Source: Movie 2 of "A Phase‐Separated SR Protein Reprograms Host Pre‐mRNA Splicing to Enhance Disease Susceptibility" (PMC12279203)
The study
The authors examine SR30, a serine/arginine-rich RNA splicing factor of tomato, and ask what it does in splicing and in the response to the late blight pathogen Phytophthora infestans. Part of the work follows where the protein sits in living plant cells and how it behaves there.

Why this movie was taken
It is part of the basic description of the protein's dynamics in the nucleus. SR30 tagged with GFP (green; brighter means more tagged protein) is filmed by laser scanning confocal microscopy. The cells are most likely epidermal cells of Nicotiana benthamiana leaves transiently expressing GFP-SR30; the paper states this for its companion bleaching experiment but not explicitly for this movie. No pathogen treatment is mentioned for it. There is one panel, with only the green channel. A fixed white arrow marks a place to watch. The movie has 41 frames; the frame interval is not given, and no clock or scale bar is visible in the frames seen.

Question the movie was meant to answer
How do the bright GFP-SR30 bodies, especially near the arrow, behave over time?

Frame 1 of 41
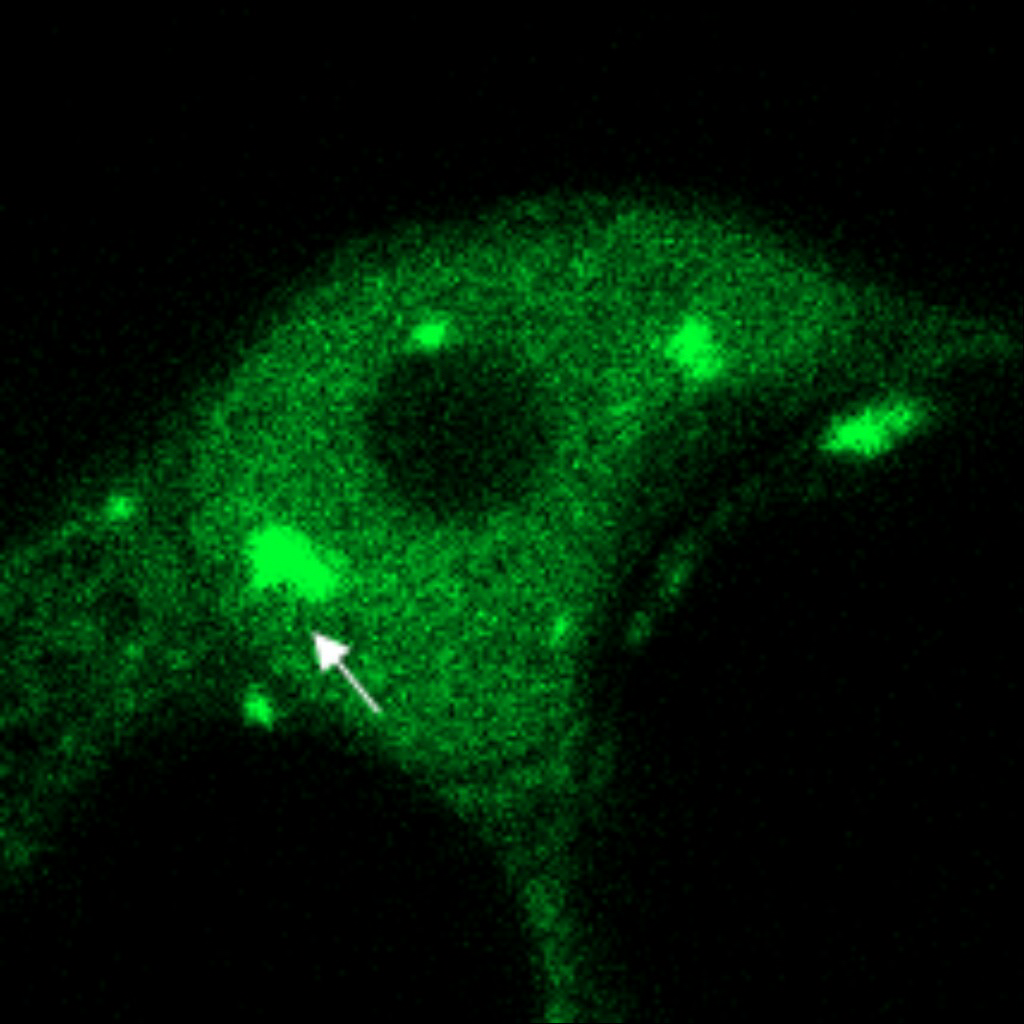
SR30 is an SR protein: its RNA-recognition motif binds pre-mRNA, and its arginine/serine-rich tail binds other splicing factors. In plant nuclei, SR proteins typically exchange between a dilute nucleoplasmic pool and speckles, condensed stores of splicing factors near transcribing genes. In other cells, phosphorylation of the tail and ongoing transcription control this exchange. The movie asks whether GFP-SR30 bodies are fixed deposits or mobile, perhaps liquid-like, assemblies that can move, reshape, fuse or split.

Here GFP-SR30 occupies both states. A diffuse pool fills what is most likely the nucleus and spares a round region, probably the nucleolus, where ribosomal RNA rather than pre-mRNA is processed. Within this pool the protein is concentrated in several bodies: one beside the nucleolus, one farther off, and the largest next to the arrow. That largest body is lobed rather than round, so it could be two bodies touching or merging, one being deformed, or one about to divide; a single frame cannot decide.

Weaker signal continues into strands that resemble cytoplasm squeezed between dark vacuoles, and some bright bodies appear to lie there. Without a nuclear marker the nuclear edge is uncertain; these outer bodies may be cytoplasmic SR30 assemblies, favoured by overexpression, or autofluorescent plastids.

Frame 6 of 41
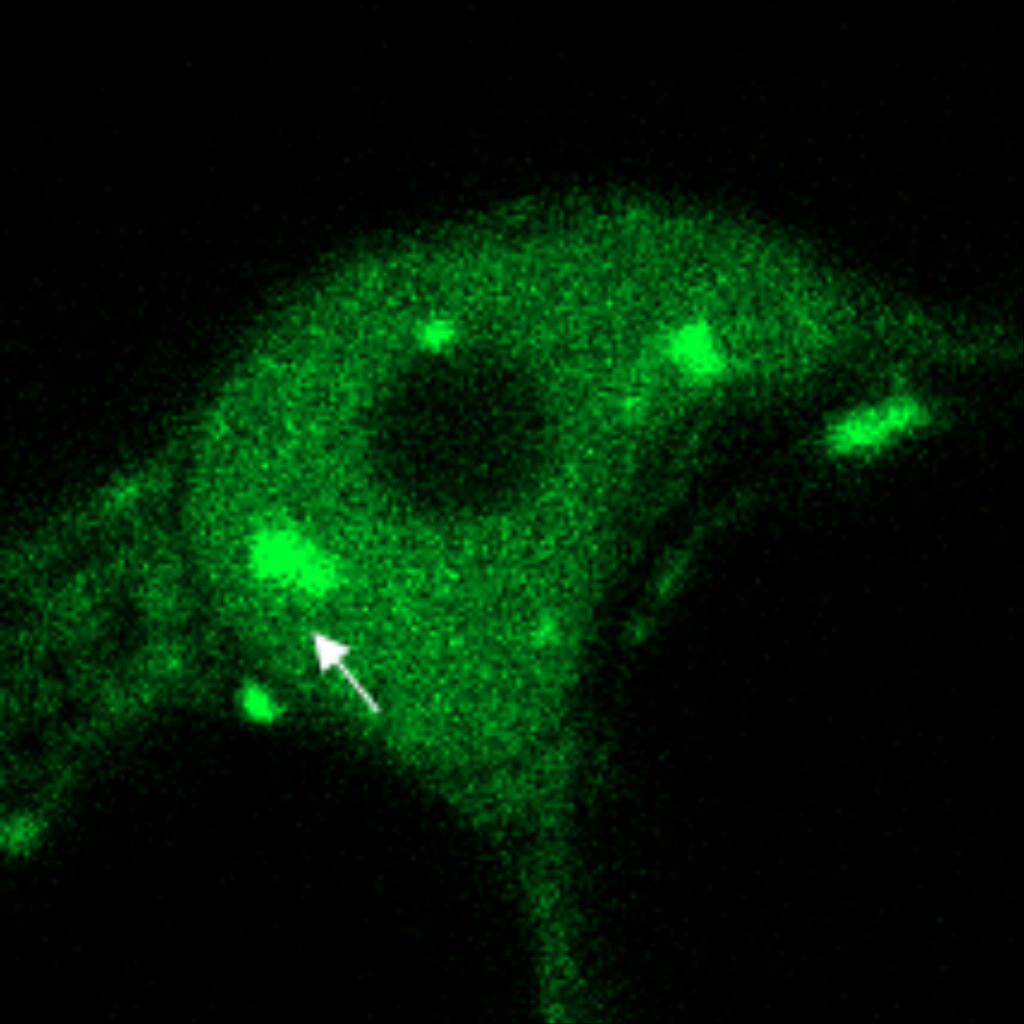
The SR30 body beside the arrow holds its place but has neither fused into a sphere nor split. Its large and small lobes show a notch between them at some moments and a continuous bridge at others, with no steady trend in the gap, while the small lobe dims slightly. This favours two touching bodies, or one with a narrow neck, over a single smooth droplet, although slight rocking through the optical section could produce the same flicker. A freely flowing droplet would tend to round up; the persistent lobes may mean that the material is viscous or that RNA or chromatin holds the lobes in place, but without a frame interval this cannot be judged.

The other two prominent nuclear bodies also keep their positions around the nucleolus, as speckles tethered in the nucleoplasm would. On the nuclear side nearest the arrowed body, a darker rim separates the nucleoplasm from the weaker cytoplasm, strengthening the case that the bodies beyond it are extranuclear. There, one spot flickers and fades while another appears at the far end of the strand beside the vacuole, probably by drifting through the focal plane with moving cytoplasm.

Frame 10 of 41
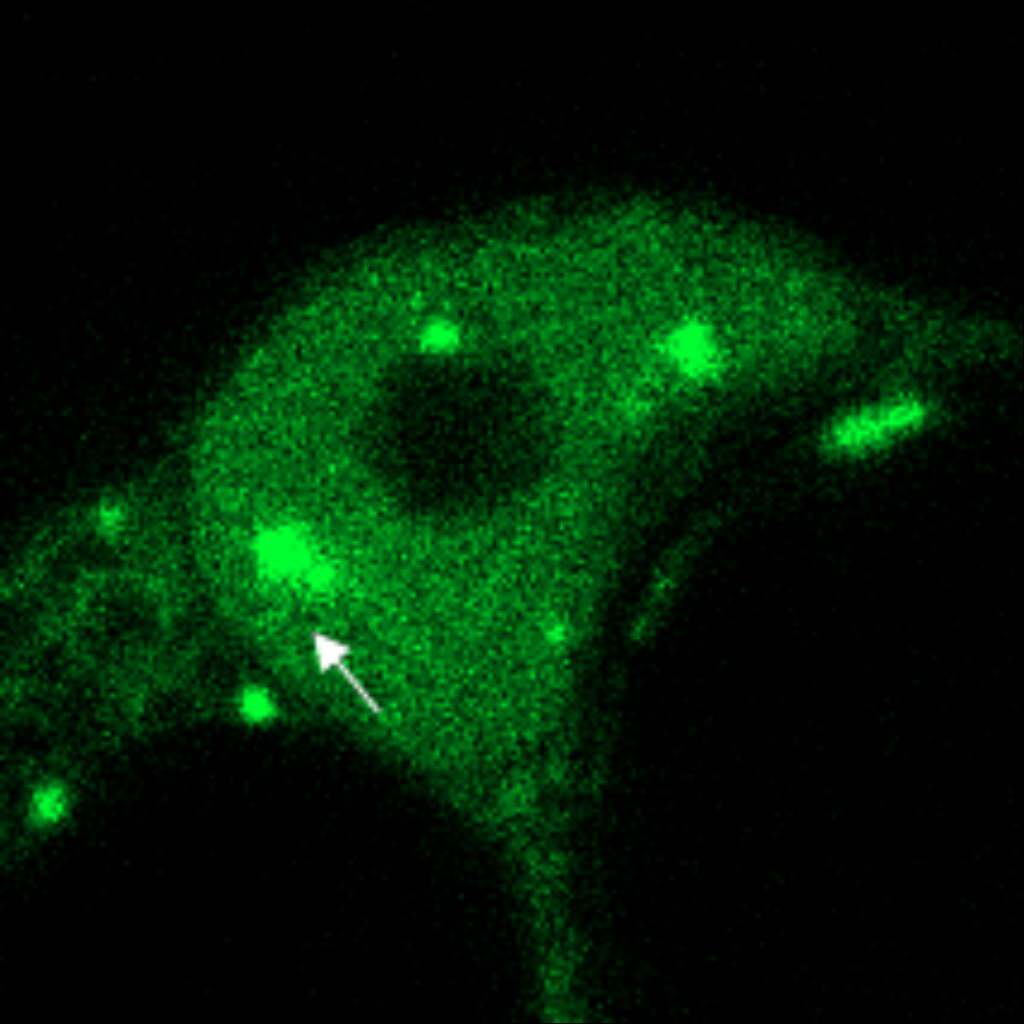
The arrowed SR30 body is still neither merging nor dividing. Its small lobe pales modestly around frames 8–9 but stays about twice as bright as the nucleoplasm, so the body remains tapered rather than round, and by frame 10 a shallow notch marks the lobe again in the same place. The distance between the lobes has not shortened. So small a dip more likely reflects the small lobe tilting slightly out of the optical section than its protein dissolving and reassembling, though rapid exchange with the nucleoplasm cannot be excluded. The bodies around the nucleolus also stay put, consistent with anchoring by chromatin or RNA.

The cytoplasm is livelier. The outermost body moves steadily along the vacuole-facing edge of the strand toward the nucleus, brightening as it comes better into focus, while the faint cytoplasmic mesh rearranges between frames. Such travel suggests streaming, which in plant cells is driven by myosin on actin. Yet the body just outside the nucleus barely moves, so it is probably held there or sheltered from the flow.

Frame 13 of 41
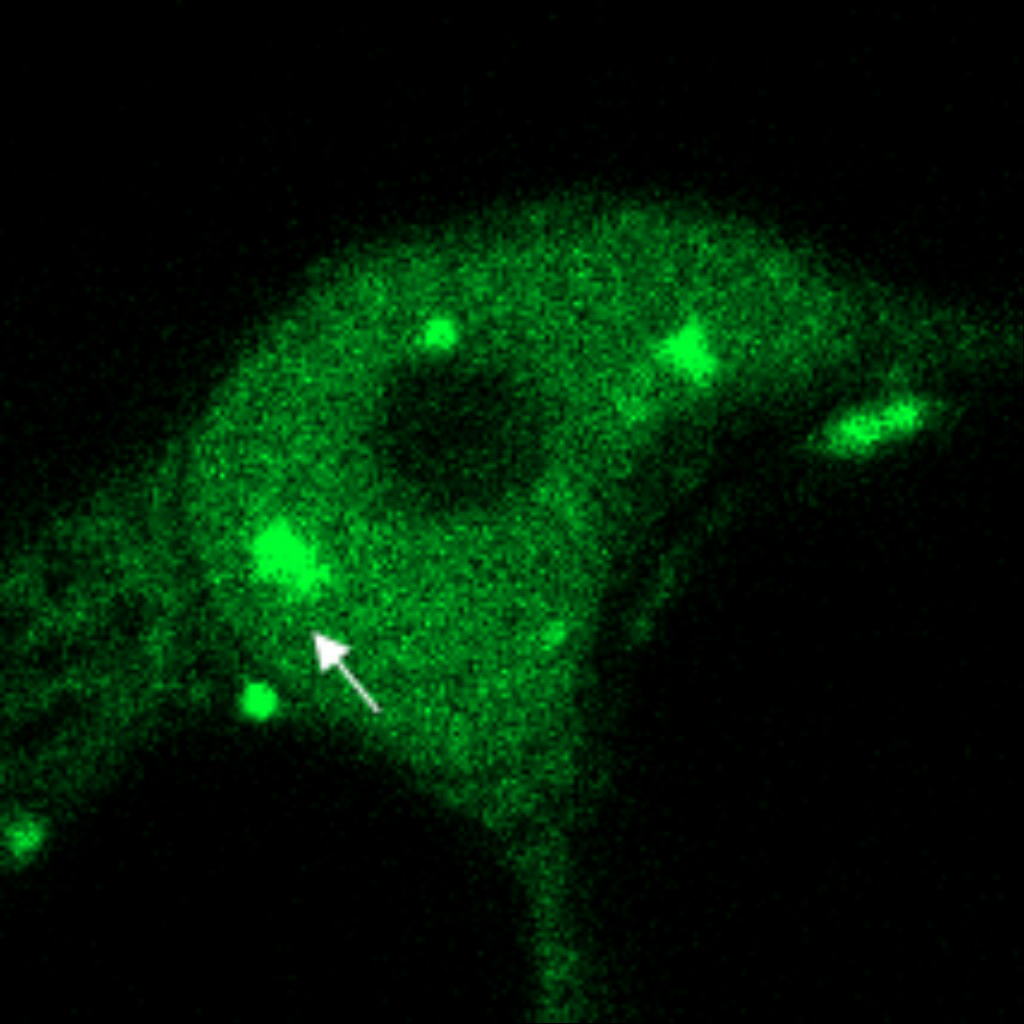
The two lobes of the arrowed SR30 body now look more closely joined. The notch at frame 10 fills in by frame 11, and through frame 13 the body is one tapered mass with a broad bridge, still elongated rather than round. This could be early coalescence, with viscosity or bound RNA slowing the rounding, but the bridge has come and gone before, so a small change in tilt remains just as plausible. The body across the nucleolus becomes more angular without moving away, which suggests that anchored bodies can still change outline, although so small a change could also come from focus.

In the cytoplasm, the outermost body reverses and travels back along the vacuole edge, away from the nucleus, dimming at frame 12 and partly recovering. This weakens the earlier picture of steady transport toward the nucleus; back-and-forth streaming or changing motor-driven movement fits better. The body just outside the nucleus stays nearly still, so motion is local rather than a shift of the whole cell.

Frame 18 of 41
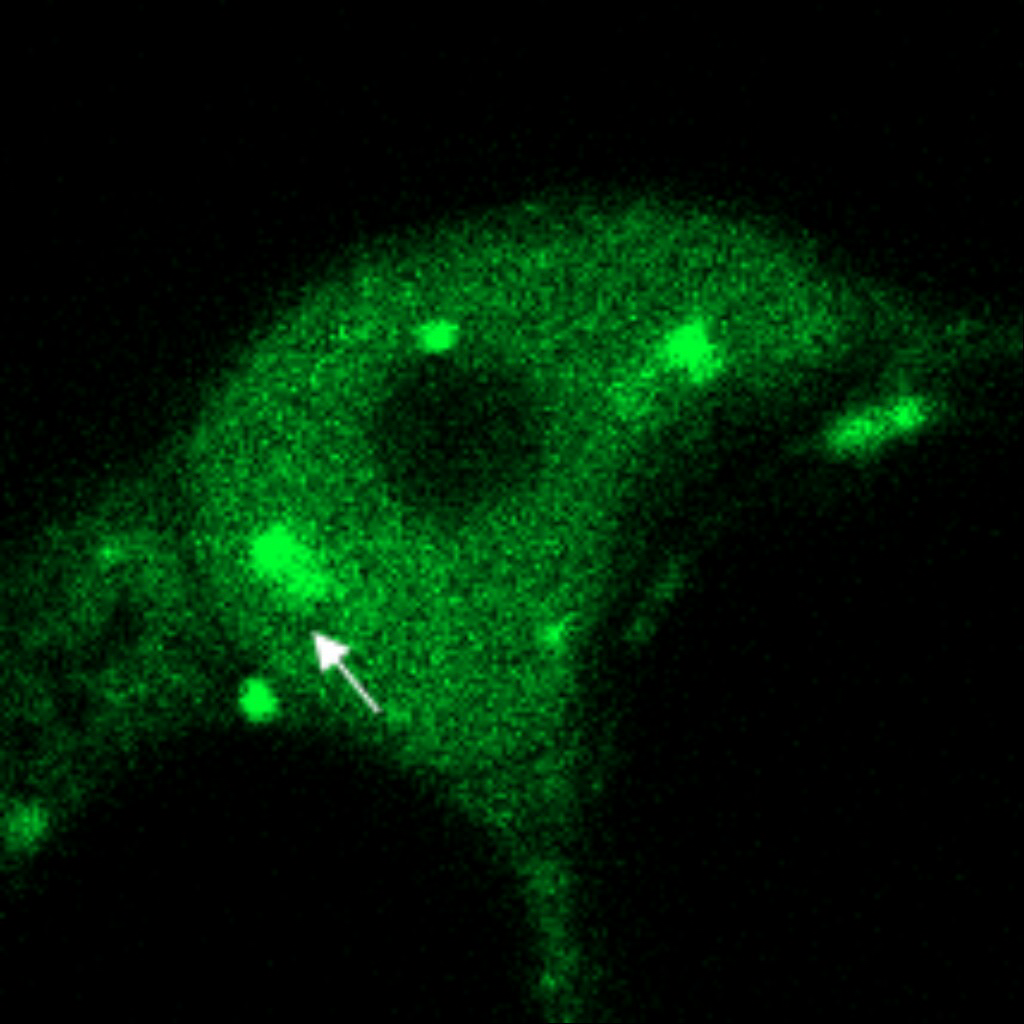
The arrowed SR30 body again fails to complete fusion. Its lobes are broadly joined at frame 14, the whole body dims and blurs through frame 16, two distinct lobes with a notch return at frame 17, and by frame 18 they look bridged again. This weakens the early-coalescence reading from frame 13: a lasting pair of touching or narrowly connected domains, rocking through the optical section, fits better. Their persistence suggests slow relaxation or a shared tether to chromatin or RNA, though a liquid interior with rapid protein exchange remains possible, because a stable outline says nothing about turnover inside.

The bodies around the nucleolus stay anchored. The nuclear edge is clearer: around frames 15–16 a faint rim curves across the base of the nucleoplasm, setting it apart from the cytoplasmic strand below. In the cytoplasm, the outermost body drifts slightly outward, then back, more like local jostling than directed transport. The flat, rod-like body by the opposite vacuole holds its place, but its waist deepens and its brighter end switches from the one nearer the nucleolus to the far one. A plastid turning slightly would explain this, as would two touching bodies at different depths.

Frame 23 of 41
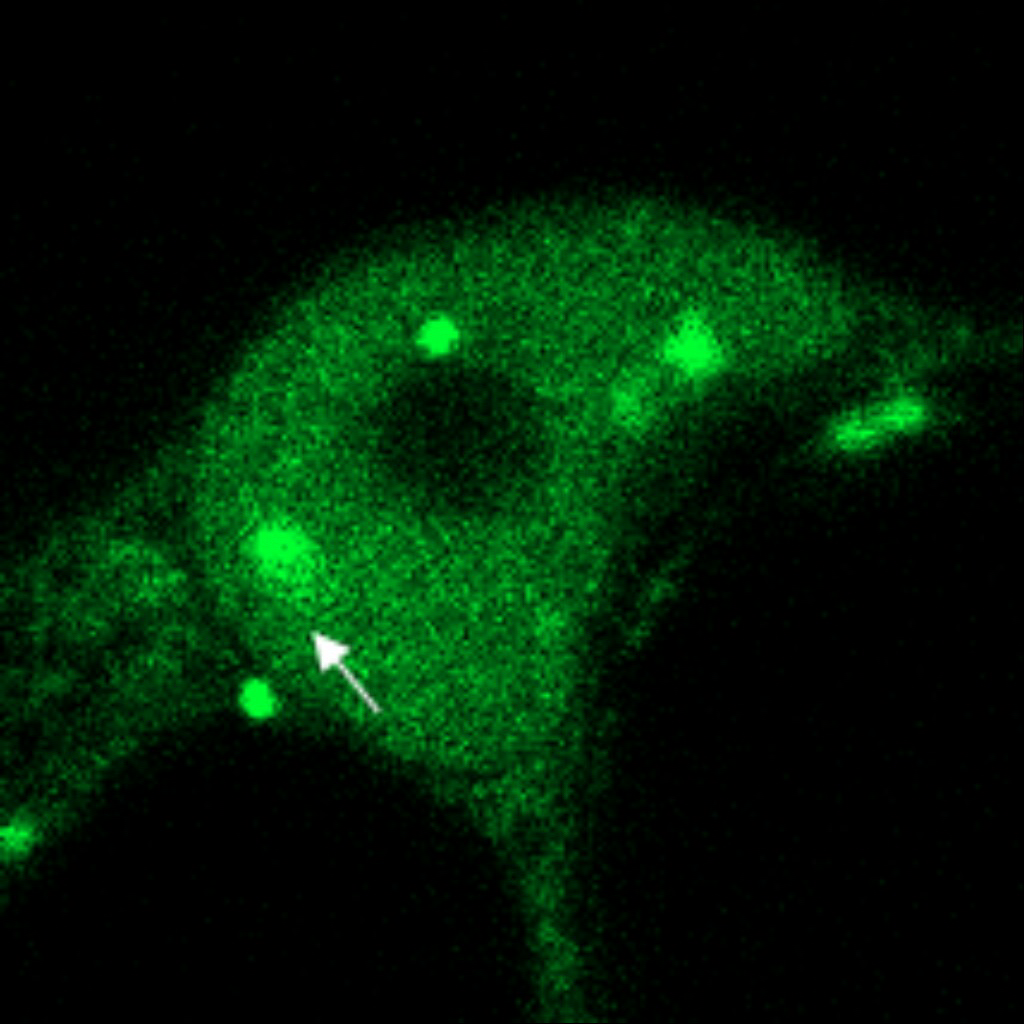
The arrowed SR30 body loses its small lobe, in the clearest change of outline so far. Both lobes are distinct at frame 19; the small one then fades over frames 20–21, and by frames 22–23 a single, nearly round mass with a faint fringe remains. The lobe pales where it sits, without its centre drawing closer to the large lobe, and the bright core of the large lobe shrinks rather than grows. That fits tilt out of the optical section, or loss of protein to the nucleoplasm, better than coalescence. Only a lasting, larger and rounder body would revive the fusion reading.

The whole section seems to be shifting slowly in depth. The dark nucleolar disc is now about a fifth smaller in area than at the start and slightly less dark, although the nuclear outline has not changed, as expected if the section slides off the nucleolus's widest level. A small spot near the vacuole-facing edge fades, while the body beside the nucleolus is larger and rounder, and a thin bridge becomes visible between the body across the nucleolus and its weak neighbouring patch around frames 20–22. These opposite changes argue against general bleaching. Outside, the outermost body drifts farther from the nucleus.

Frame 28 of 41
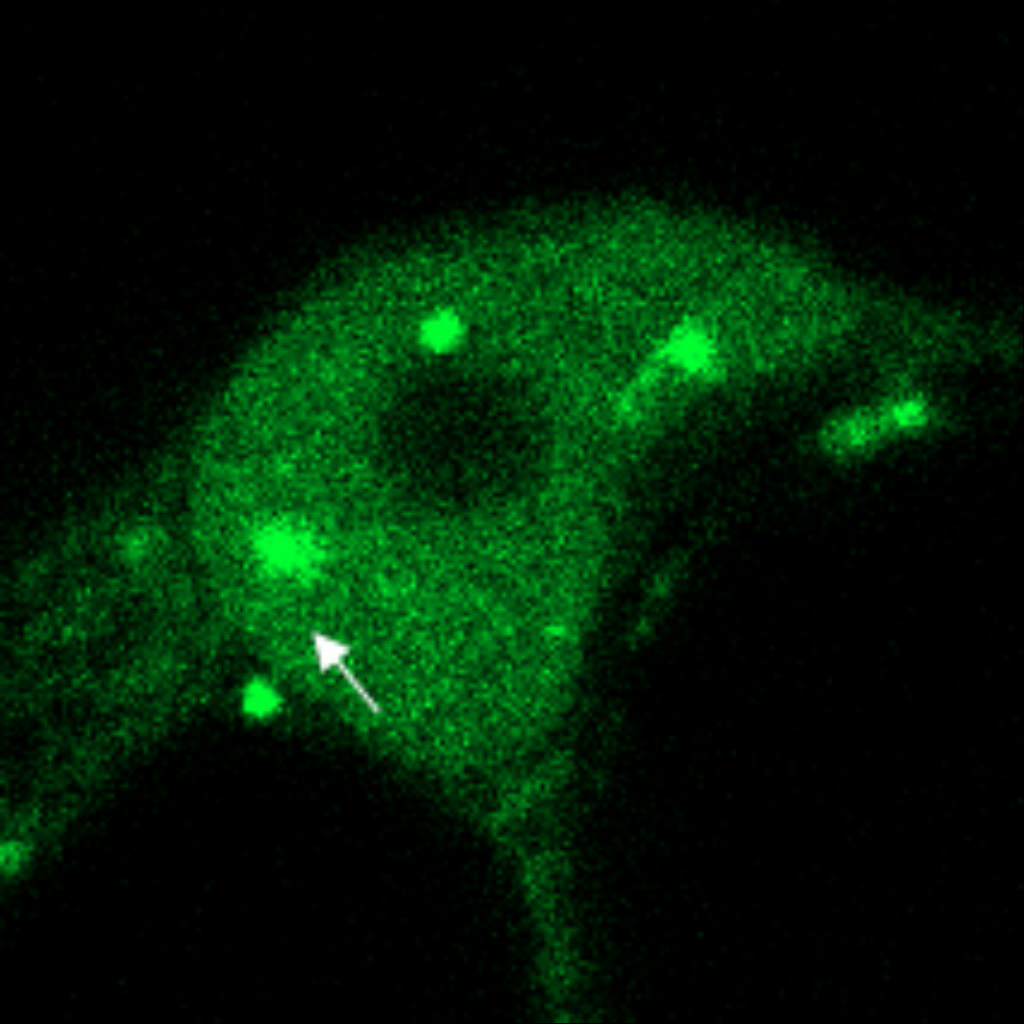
The arrowed SR30 body stays a single mass: the separate small lobe has not returned since frame 22. A faint skirt still points toward the arrow in frames 24–25, fills out into a broad taper at frame 26, and shrinks until the body is compact, though ragged, at frame 28. Slow coalescence would leave one body like this, but the lobe was never seen sliding inward, and the bright core is little more than half its area in frame 1 instead of larger. Tilt or sinking out of the section, or loss of protein to the nucleoplasm, fits that shrinkage better. The nucleolar disc also keeps narrowing, by about a quarter in area since the start, so a slow change of depth is probably part of the story.

Across the nucleolus, the thin bridge between the body and its weak neighbouring patch strengthens and is clearest at frames 27–28. SR30 may be linking two domains along shared chromatin or RNA, or a continuous structure may be entering focus. Neither has moved far, so tethering still fits. In the cytoplasm, the outermost body continues outward, nearly leaves view at frame 27 and is partly back at frame 28.

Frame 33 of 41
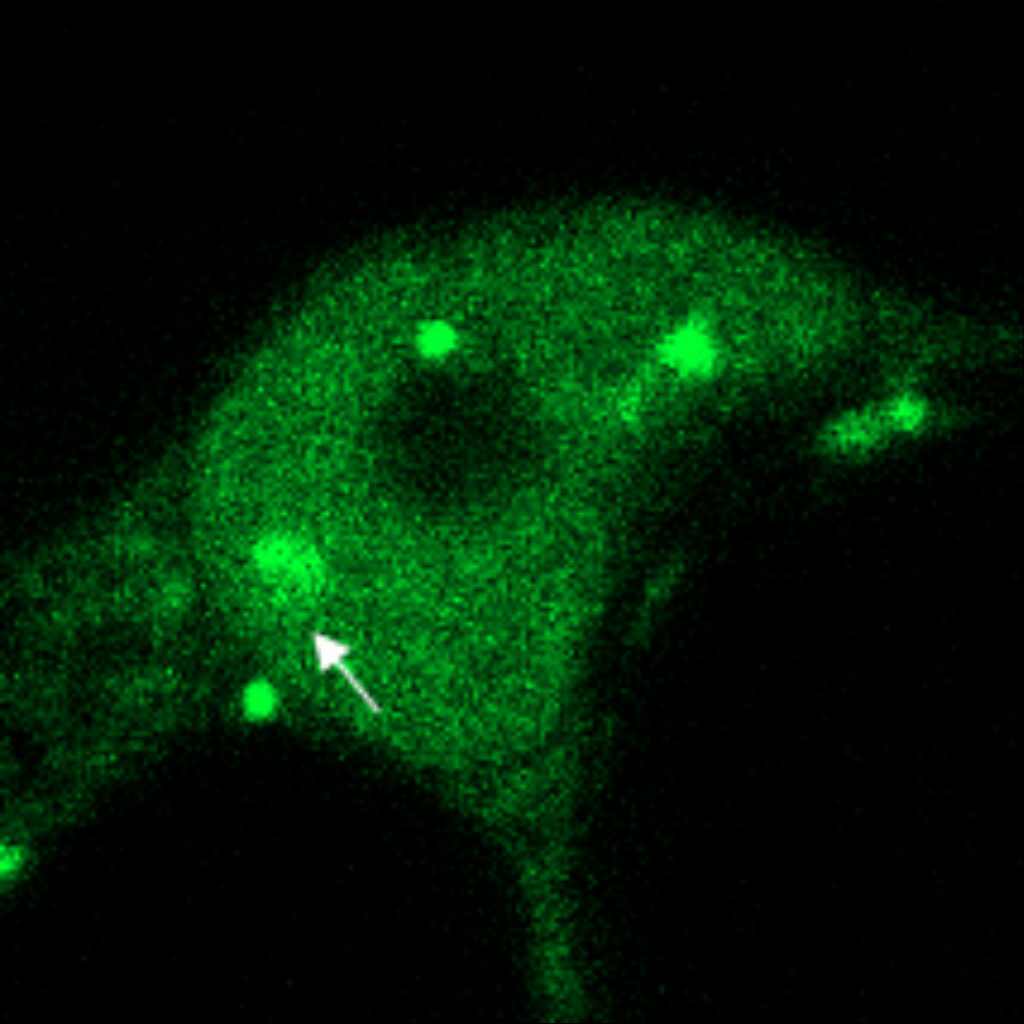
The arrowed SR30 body remains one mass, but it does not mature into the compact, bright sphere expected of a relaxed fusion product. It is ragged at frames 29–30, more compact at frame 31, then tapers toward the arrow, and by frame 33 it is paler with a soft edge. The paling continues a long decline: the bright core now covers less than half its area in frame 1. This counts against simple coalescence. The other nuclear bodies stay bright, so bleaching is unlikely, but a slow depth shift is not excluded: the nucleolar disc keeps shrinking and becoming less dark inside an unchanged nuclear outline. Bodies at different heights would respond differently to such a shift, so the arrowed body may be leaving the section while others come into it. Loosening that releases SR30 into the nucleoplasm could look the same.

Across the nucleolus, the thin bridge persists through frame 32 and is fainter at frame 33, while both ends hold position, so the link may be a tethered strand only partly in focus. Outside the nucleus, the outermost body edges back into view, again fitting back-and-forth cytoplasmic motion.

